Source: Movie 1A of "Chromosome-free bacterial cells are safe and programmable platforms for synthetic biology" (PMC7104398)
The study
The authors put the gene for I-CeuI, an endonuclease that recognises a 26-base-pair sequence in 23S rRNA genes (seven sites in the E. coli chromosome), under a tightly regulated inducible promoter in bacteria. They test what its expression does to the chromosome and to the cells.

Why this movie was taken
It follows the nucleoid DNA of individual E. coli cells carrying the inducible I-CeuI plasmid (I-CeuI+); a companion movie (1B) shows a control strain without I-CeuI. Cells were stained with DAPI (blue, labels DNA; 100 µM in the methods), then immobilised on an agar slide containing the inducer of I-CeuI (anhydrotetracycline in E. coli). Single panel, widefield fluorescence microscope, blue channel only. The methods say frames were taken every 15 min for about 24 h; this file has 89 frames, with no printed clock or scale bar. The exact E. coli strain is not stated for this movie.

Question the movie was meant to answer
Does the DAPI signal in E. coli cells change over time after I-CeuI is induced, and if so how, when and in which cells?

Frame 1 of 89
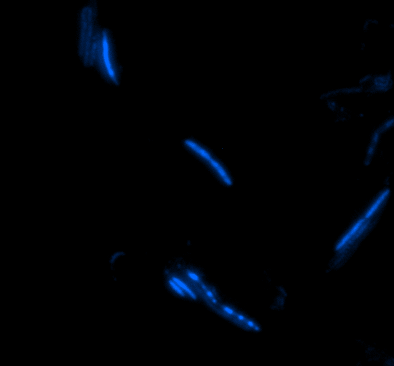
These E. coli cells each keep their genome, a circular chromosome of several megabases that may be partly copied during growth, as a nucleoid folded by supercoiling and DNA-binding proteins. DAPI reports that DNA. TetR normally keeps an anhydrotetracycline-responsive promoter off; the inducer in the agar should release it, so that I-CeuI is made and cuts the chromosome at its seven 23S rRNA gene sites. In E. coli generally, RecBCD processes broken ends and RecA repairs them from an intact sister copy, but an enzyme that cuts every copy leaves no template, and RecBCD can then degrade long stretches. The movie asks whether the nucleoids persist, reorganise or disappear.

At the start, several cells still hold abundant DNA. The isolated central rod is filled almost end to end, with a slight narrowing at its middle, perhaps between two segregating nucleoids. One long filament or chain instead carries its DNA as separate compact clumps, so the population is already uneven; early damage, blocked division or stress could explain this, and one frame cannot tell which. Neighbouring cells are much dimmer, some stained mainly along their edges, suggesting little accessible DNA or poor dye uptake. DNA loss cannot be judged yet; these are the baselines.

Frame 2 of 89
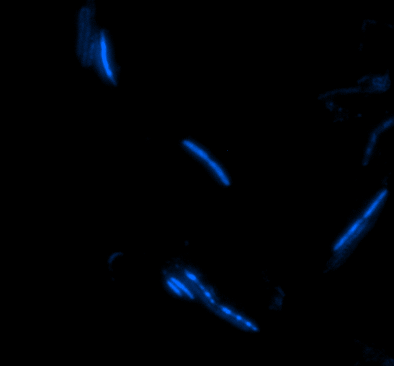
The nucleoids are essentially intact after this first interval, nominally 15 minutes: every cell rich in DNA at the start still is, and the long filament keeps the same row of separate clumps. This lag is expected, because the inducer must enter, release TetR and allow I-CeuI to be made. Even then, seven cuts would leave very large fragments that still stain with DAPI; the signal falls only once DNA is degraded or lost, so steady staining does not show that the chromosome is uncut.

The isolated central rod is slightly dimmer and more even along its length, with a fainter mid-cell narrowing. That could be early loosening of its nucleoids, but a small focus shift or bleaching would look the same, so I would not call it DNA loss yet. No cell has visibly lengthened or divided, so growth is slow or stopped, perhaps from DNA damage, DAPI itself or the conditions on the agar.

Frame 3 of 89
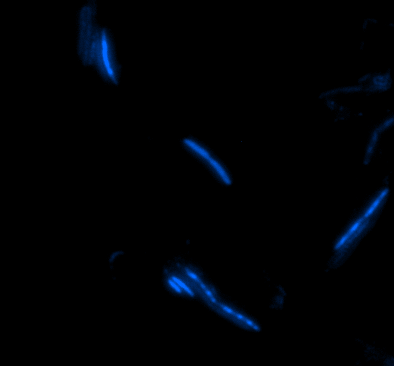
The nucleoids still hold their DNA about 30 nominal minutes in, and no cell has clearly lost it, elongated or divided, but the first reorganisation is starting. The long filament keeps its clumps in the same order and spacing while they soften and the gaps between them gain signal, the widest gap most clearly. A uniform fade would dim gaps and clumps together, so some DNA is probably beginning to spread out of the clumps, although a small focus change could add to the effect. In the long cells near the field edge, the smooth DNA is becoming faintly uneven, as if starting to gather.

I-CeuI may already be cutting in some cells. Breaks alone need not disperse a nucleoid, because DNA-binding proteins and crowding by the cytoplasm can hold large fragments together, but loss of supercoiling near breaks could loosen compact clumps. The isolated rod is slightly dimmer, while the paired short rods stay strongly stained. The dim neighbours have not gained signal, which argues against their simply taking up DAPI late, at least so far.

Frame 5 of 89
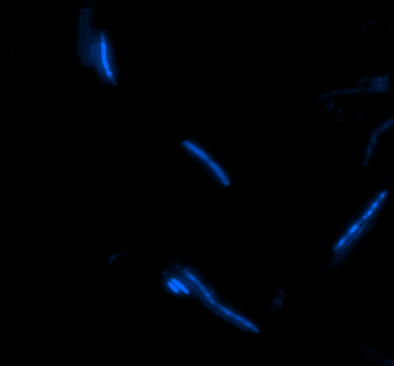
The nucleoids are now clearly reorganising, about one nominal hour in, and different cells go in different directions. In the long filament the compact clumps fade step by step while the gaps between them hold or gain signal, so DNA is evening out along the cell. The long cells near the field edge do the reverse: smooth DNA breaks up into beads. In the paired short rods, both nucleoids shorten, mainly from the end toward the filament, but stay strongly stained, which looks more like compaction than wholesale loss.

Bleaching or one focus shift would not easily produce these opposite changes, although local tilt could contribute. I-CeuI cuts could relax supercoiled domains and loosen clumps, while a response to double-strand breaks could compact others: in other work, E. coli treated with break-inducing drugs condenses its nucleoids within tens of minutes, in a process that needs RecN and RecA [PMC12462666]. Which acts in which cell here is a guess. The isolated rod only dims slightly, and no cell has visibly emptied or divided.

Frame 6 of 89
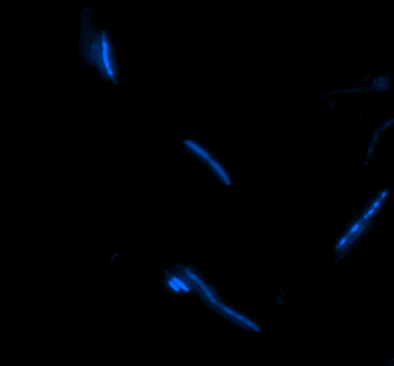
The nucleoids continue along the same courses over this nominal 15 minutes, with no new kind of change. In the long filament, a dimmer, nearly continuous thread of DNA remains, with clumps about as distinct from their gaps as before, so little further decondensing shows in this step. The long cells near the field edge keep their DNA in distinct beads, slightly better separated, so their condensed state has lasted beyond one frame. The isolated rod stays filled, with its mid-cell narrowing still present.

Almost every cell dims by about the same absolute amount, whether bright or faint, so the faint cells seem to lose most. DNA digestion, or bleaching in proportion to signal, would not give such an equal drop; a shared fall in background light or display level would. Most of this step should therefore not be read as DNA loss. The paired short rods look unchanged, but their signal is near saturation and could hide a modest decline. No cell has clearly emptied, grown or divided.

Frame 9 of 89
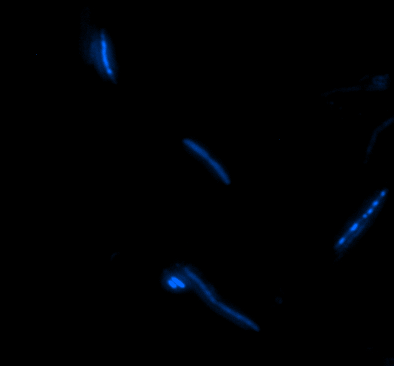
The nucleoids are separating further into two states by about two nominal hours: compact and strongly stained, or spread and fading. In the paired short rods, both DNA masses shorten steadily, mainly from the end toward the filament, while their cores stay saturated. The glow around them grows slightly, so compaction fits better than simple bleaching, although DNA lost at the ends is possible. The beads in the long cells near the field edge likewise become rounder and more sharply separated, so condensation there is still advancing. A response to DNA breaks could drive this; shrinkage of the whole cell interior would look similar without a visible envelope.

The long filament's DNA is now a dimmer, more even thread with its clumps nearly gone. It and the isolated rod lose about a fifth of their remaining signal, and the already faint cells lose more, some nearly reaching the detection limit. In the companion control without I-CeuI, nucleoids hold or gain DAPI signal over the same number of frames, so bleaching alone is an unlikely cause if the exposure was the same. DNA degradation fits, but is not shown directly. No strongly stained cell has emptied or divided.

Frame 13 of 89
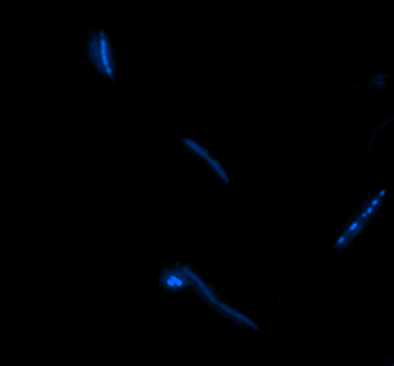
The nucleoids keep following their two courses, and by about three nominal hours compaction is still advancing in the strongly stained cells. In the paired short rods, the DNA shortens a little at each step without a sudden collapse: the shorter mass is now almost round, and the longer one is developing a slight waist, as if gathering into two lobes. These could be two partly segregated chromosome copies condensing separately, or one cut genome collapsing into clumps. Their saturated cores still hide how much DNA remains, so compaction and trimming by RecBCD may be happening together. The long cells near the field edge keep the same row of beads while the signal between them fades.

The dim rods lying against the strongly stained curved cell now slip below detection, while that curved cell keeps its DNA. These rods had little accessible DNA or dye from the start, so their disappearance could be DNA digestion, dye leaving, or a small fade crossing the detection limit. The filament and isolated rod lose about a quarter of their remaining signal, spread along their length. No strongly stained cell has emptied, and none visibly grows or divides.

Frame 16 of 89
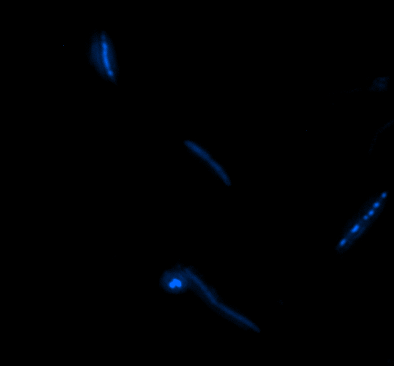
The compacting nucleoids in the paired short rods continue to draw in, and by about 3 h 45 min nominal they read as one small arched mass. The longer one shortens a little at each step, and the gap between it and the rounder one closes gradually. Chromosomes in two separate cells could not fuse, so either their saturated signals now blur together, or both masses share one cytoplasm. With no envelope visible, my label of two rods is therefore only an assumption. Continued condensation, trimming of DNA ends, or both would fit this slow shrinkage.

In the long cells near the field edge, the beads keep their number and order, so condensed DNA there neither merges nor disperses; that state seems nearly settled. The filament and isolated rod each lose about a fifth of their remaining signal along their whole length, and the thin faint cell at the field edge drops close to detection. Loss from every part of a cell at once fits digestion of many fragments, but dye leaving the cell would look the same. No strongly stained cell has emptied, and none visibly grows or divides.

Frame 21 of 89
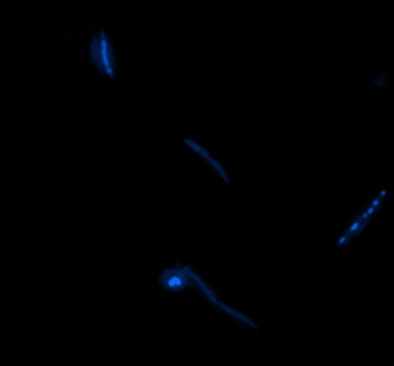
The nucleoids have largely settled into the states they reached earlier, and by about five nominal hours the main change is a slow, general loss of DAPI signal. The arched DNA mass beside the filament keeps its shape and strong staining while the notch between its lobes fills slightly, so compaction has slowed sharply. It may be nearing a packing limit set by crowding and DNA-binding proteins, although saturation still hides any modest loss of DNA.

The beaded cells near the field edge keep every clump in place. All the beads dim, the one at the end away from the field edge more than the large one next to it, so DNA may be lost unevenly, though a slight tilt could do this too. No clump vanishes, which argues against rapid RecBCD digestion of one clump at a time. The filament and isolated rod fade along their length, and one already faint cell slips almost below detection. The control without I-CeuI keeps its signal over the same number of frames, so slow degradation or dye loss fits better than bleaching alone. No strongly stained cell has emptied, grown or divided.

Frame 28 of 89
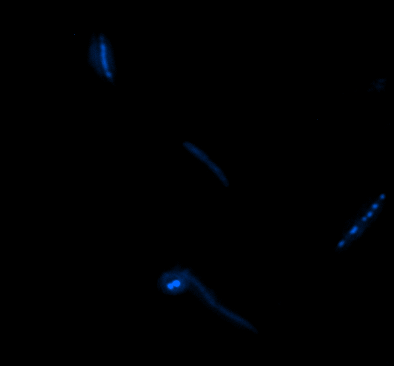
The DNA beside the filament has changed from an arch into a two-lobed body by about 6 h 45 min nominal. Most of this happened in one step just after the last note, when the arch's bent arm drew into the neighbouring lobe. The mass kept nearly the same visible area in that step, so it changed shape without packing much tighter, perhaps after a tether or envelope contact gave way; a tilting cell could also hide an arm this quickly. The waist then deepened slowly and the lobes tightened a little. The two lobes, probably the original two masses, stay distinct, which weakens the case for fusion: blurred light from separate masses could have made the arch. The lobes remain saturated, so DNA loss within them cannot be measured.

Elsewhere, the beaded cells keep each clump in order while dimming slightly, and the isolated rod fades along its length. The filament's thread fades most at the end away from the two-lobed mass, where it begins to shorten. Degradation or dye loss fits this, and so would that end tilting out of focus. No strongly stained cell has emptied, grown or divided.

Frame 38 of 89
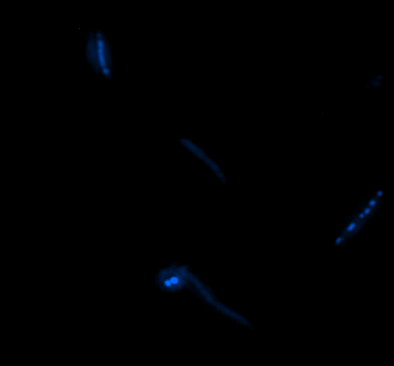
The nucleoids are nearly static through this interval, to about 9 h 15 min nominal, and the remaining trend is a slow fading of DAPI signal. The two-lobed DNA beside the filament keeps its orientation, and its waist narrows until the lobes look like two nearly separate round bodies. That supports two distinct DNA masses, each condensed about its own centre. The lobes are still saturated, so their slight tightening could equally be a fading rim, and any DNA lost inside them would not show.

The beaded cells hold the same clumps in the same order, a little dimmer, so the condensed DNA there seems locked in place, probably by cells that are no longer transcribing or growing actively. The filament's thread stays unbroken but draws back further at the end away from the two lobes, and the isolated rod fades a little more toward one end. Digestion working through the DNA there could do this, as could a dim end falling below detection or out of focus. Rapid RecBCD digestion would probably be more abrupt, but slow degradation remains possible. No cell has divided or lengthened.

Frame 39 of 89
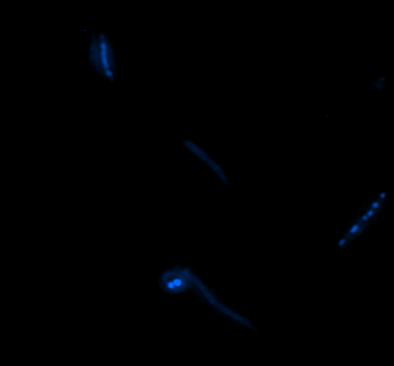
The nucleoids did not visibly change over this nominal 15 minutes, to about 9 h 30 min. All the cells shift together by the same small amount, which is stage or agar drift and not motility. The two-lobed DNA beside the filament keeps its waist and orientation, and the beaded cells keep every clump in order, so condensed DNA is stable on this timescale, probably because little transcription or growth is left to rearrange it.

The filament and isolated rod still hold faint DNA signal along their length, and the rod's mid-cell narrowing persists, so neither has abruptly emptied. Their slight differences in texture are no larger than focus flicker. If I-CeuI has cut these chromosomes, the fragments are still being retained, though one quiet interval cannot rule out slow digestion, and the saturated lobes would hide it.

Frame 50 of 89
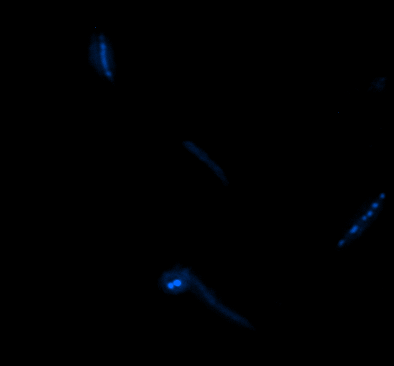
The nucleoids remain locked in their earlier states to about 12 h 15 min nominal, and the long loss of DAPI signal comes to an end: it reaches its lowest level at about 10 h 45 min and then stays flat. The two-lobed DNA keeps its waist and orientation, and the beaded cells keep every clump in order, so neither compaction nor dispersal is visibly advancing.

After so long without growth or division, these cells are probably arrested or dead. In other work, the cytoplasm of bacteria with little metabolic activity has been described as glass-like, trapping large structures, which could hold even fragmented DNA in place. Lasting condensation alone therefore does not show that repair or any active response continues.

The filament and isolated rod keep a weak signal, about a fifth or less of what they started with, and the filament's far end draws back slightly more. If RecBCD was degrading this DNA, that work has probably stopped, having run out of accessible DNA, energy or active enzyme. What remains could be undigested fragments or general background staining of the cell. The saturated lobes still cannot be judged for DNA loss.

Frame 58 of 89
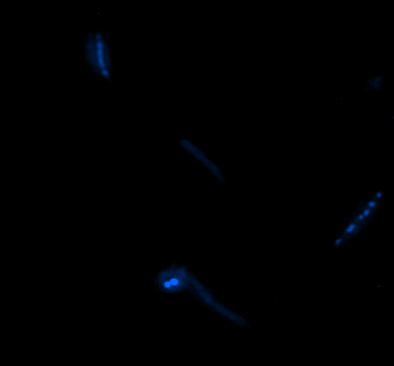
The nucleoids show no clear structural change over these nominal two hours, to about 14 h 15 min. The two-lobed DNA keeps its waist and orientation, and every clump in the beaded cells stays in order. The filament and isolated rod do not fade further, and the glow around the two lobes gains slightly.

Most visible reorganisation therefore came in the first few hours, with the two-lobed mass taking shape somewhat later, and no second wave of DNA loss has followed so far. If I-CeuI cut these chromosomes, RecBCD has probably stalled, run short of ATP or lost access to the ends in these apparently inactive cells. Equally, the cells may have stopped working before much enzyme was made. DAPI cannot distinguish an intact chromosome from retained fragments, and the saturated lobes could still hide modest loss.

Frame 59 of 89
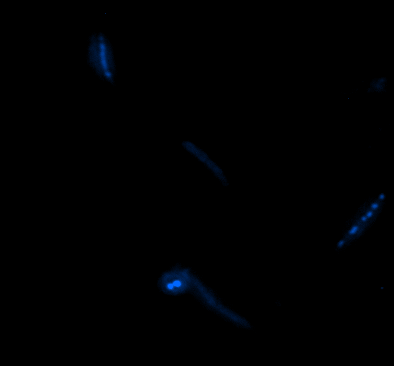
The nucleoids did not visibly change over this nominal 15 minutes, to about 14 h 30 min. All the cells move together by the same small amount, so this is drift of the stage or agar and not motility. The two-lobed DNA keeps its waist and its angle to the filament, and the beaded cells keep every clump in order and spacing, so the condensed DNA remains held in place, probably in arrested or dead cells.

The filament and isolated rod keep their faint, continuous DNA signal. The rod's mid-cell narrowing looks marginally clearer, but by no more than focus flicker, so I would not read it as renewed segregation or division. Neither cell abruptly loses its remaining signal, which argues against a burst of RecBCD digestion in this interval, though slow digestion would be invisible over so short a time, as would any modest loss within the saturated lobes.

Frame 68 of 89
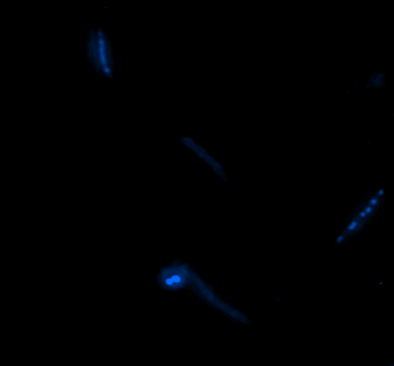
The nucleoids beside the filament change slightly over these two and a quarter nominal hours, to about 16 h 45 min. The two-lobed DNA keeps its angle and strong staining, but its waist fills from about half to about 60% of the larger lobe's width, mostly near the middle of the interval, and stays filled. Both lobes also look a little larger, and the glow around them gains signal. The condensed DNA could be relaxing as the cell loses the forces that kept it compact, or a slow loss of focus could be spreading saturated light across the gap. I would not call it the lobes merging.

The beaded cells keep every clump in order and spacing, and the filament and isolated rod keep a faint, unbroken signal that rises slightly. The DAPI decline has therefore ended, which bleaching that was still under way would not allow. A small shared rise suggests more dye or background light, and not new DNA. The absence of growth, division or fresh nucleoid movement still fits arrested or dead cells retaining their DNA, cut or uncut.

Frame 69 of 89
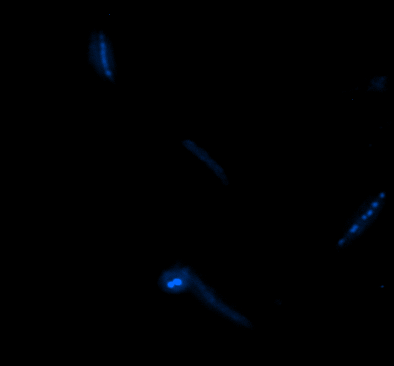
The nucleoids did not visibly change over this nominal 15 minutes, to about 17 h. The cells all shift together by the same small amount, so this is drift of the stage or agar and not motility. The two-lobed DNA keeps its waist, its angle to the filament and its surrounding glow. The beaded cells keep every clump in order and spacing, and the filament and isolated rod still carry faint, unbroken DNA signal.

This adds one more quiet interval to the plateau. The remaining DNA is still held in place, probably in arrested or dead cells with too little activity to rearrange it. No cell abruptly empties, so there is no sign of a late burst of RecBCD digestion. Slow loss would not show over so short a time, and DAPI would stain retained I-CeuI fragments much as it stains an intact chromosome.

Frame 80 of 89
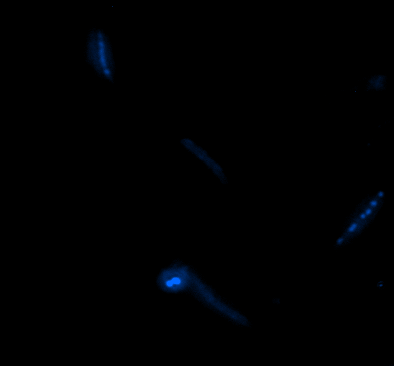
The nucleoids hold their arrangement over these two and three-quarter nominal hours, to about 19 h 45 min, with small signs of loosening. In the two-lobed DNA beside the filament, the waist fills slightly more, the lobes look a little larger and the surrounding glow gains signal, continuing gradually from frame 68. In the beaded cells, every clump keeps its order and spacing, but the largest one dims and broadens while others hardly change. DNA could be relaxing as dying cells lose the forces that keep it compact. The filament also looks slightly wider, so a slow loss of focus probably contributes, and I would not call the lobes fused.

The filament and isolated rod keep nearly the same faint signal with no gaps. DNA is therefore still being retained after nearly 20 hours, and no cell grows, divides or empties. This fits arrested or dead cells in which RecBCD digestion has stopped or never went far, though retained I-CeuI fragments would stain much like intact chromosomes.

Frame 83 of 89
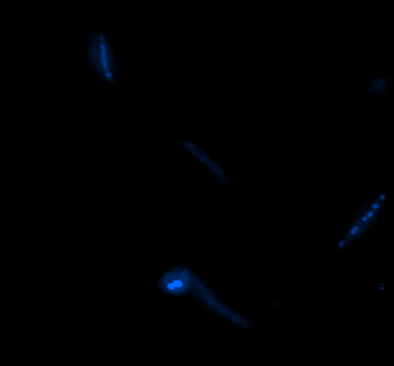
The nucleoids did not visibly reorganise over these 45 nominal minutes, to about 20 h 30 min; all the cells shift together with the stage or agar. The two-lobed DNA beside the filament keeps its angle and strong staining, and its waist stays as full as it was at frame 80. The earlier filling has therefore neither reversed nor clearly gone on, which suits a lasting loosening or a lasting focus change better than a brief flicker, without separating the two.

The beaded cells keep every clump in order and spacing, and the filament and isolated rod still carry faint, unbroken DNA signal. Whatever relaxed or condensed this DNA in the first hours is no longer acting on it strongly, probably because these cells are arrested or dead. No cell empties, so there is still no late burst of RecBCD digestion, although DAPI cannot show whether the retained DNA has been cut by I-CeuI.

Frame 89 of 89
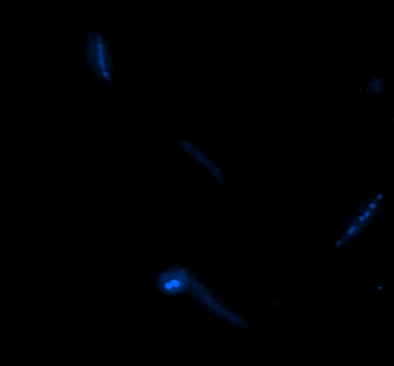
The nucleoids end the movie, at about 22 h nominal, in nearly the arrangement they held at the last note. The two-lobed DNA keeps its partly filled waist and strong staining, and the filament and isolated rod retain faint, unbroken signal. The beaded cells keep their clumps in order, but the largest clump now looks slightly divided, so its DNA may be loosening.

Over the whole movie, the DAPI signal changed mainly in the first hours and differently between cells: DNA spread and faded in the filament, faded in the rod, and condensed into beads or lobes elsewhere. Several faint cells dropped below detection within about five hours. Fading ended at about 10 h 45 min, and a long plateau with a slight late rise followed. No strongly stained cell emptied abruptly, and none visibly grew or divided. In the control without I-CeuI, nucleoids keep their signal for at least 77 frames, which favours I-CeuI cutting and partial RecBCD digestion over bleaching if the imaging was the same. Those control cells do not visibly divide either, so the arrest may come from DAPI or the slide. Saturation hides any DNA loss within the lobes.

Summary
In these E. coli cells, anhydrotetracycline should release the promoter so that I-CeuI is made and cuts the chromosome at seven 23S rRNA gene sites. In other work, such cuts lead to chromosome degradation by RecBCD [PMC9084601]. DAPI reports the DNA, but neither the enzyme nor the cuts.

The nucleoids began to reorganise at about 30 nominal minutes and had clearly done so by 1–2 h. The filament's clumps spread into a dim thread, while smooth DNA in the long cells near the field edge condensed into beads. Two masses beside the filament shortened into an arch, which became a two-lobed body in one step just after 5 h. The isolated rod faded without forming clumps, and several faint cells dropped below detection within about 5 h.

Fading slowed after about 9 h and ended at about 10 h 45 min; the signal then rose slightly to 22 h. Arrangements held, apart from a late filling of the waist between the lobes and broadening of the largest bead, which could be loosening DNA or slow defocus. No cell visibly grew or divided, so they were probably arrested or dead. Nucleoids in the companion control kept their signal, so bleaching alone is unlikely if the imaging was the same. Control cells did not visibly divide either, so the arrest need not come from I-CeuI.

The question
Yes, the DAPI signal changes, but not in one way. By frame 44 (about 10 h 45 min) it falls to about a fifth or less in the filament and the isolated rod, and to about a third in the beaded cells; some of this is a shared background drop at frame 6, so the true loss is somewhat smaller. Several faint cells vanish by frames 13 to 21. The beads, formed by frame 9, dim but persist. The two masses beside the filament compact yet stay saturated, so their DNA content cannot be judged. Frames 59 and 89 show the plateau, with residual signal in all the strongly stained cells.

The control without I-CeuI keeps its signal for at least 77 frames, slightly above its start. Together the two movies support an I-CeuI-dependent loss of DNA signal in most cells, incomplete in some. They do not show that chromosomes were cut, or that RecBCD did the digesting.

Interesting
1. Nucleoids took opposite courses on one slide: the filament's clumps dispersed while smooth DNA elsewhere beaded (frames 1 and 9). Cells may differ in I-CeuI level, chromosome copy number or starting health. I am confident of the difference, not of its cause; in other work, double-strand breaks can condense E. coli nucleoids through RecN and RecA [PMC12462666]. Tagged I-CeuI plus a viability dye, and a recN mutant, could test this.

2. Beads kept the same order and spacing for some 20 h (frames 9 to 89), although the largest looks slightly divided at the end. Condensed DNA may be trapped by an inactive cytoplasm. Persistence is clear; trapping is a guess. Tracking inert cytoplasmic particles, with an ATP reporter, could test it.

3. The two masses beside the filament shortened into round lobes while their surrounding glow persisted (frames 1, 9 and 38), and the gap between them partly filled later (frames 58 and 68). They could be two chromosome copies in one enlarged cell, or nucleoids of neighbouring cells. I am unsure, because no envelope is visible. A membrane dye and labelled origin and terminus loci would distinguish these.

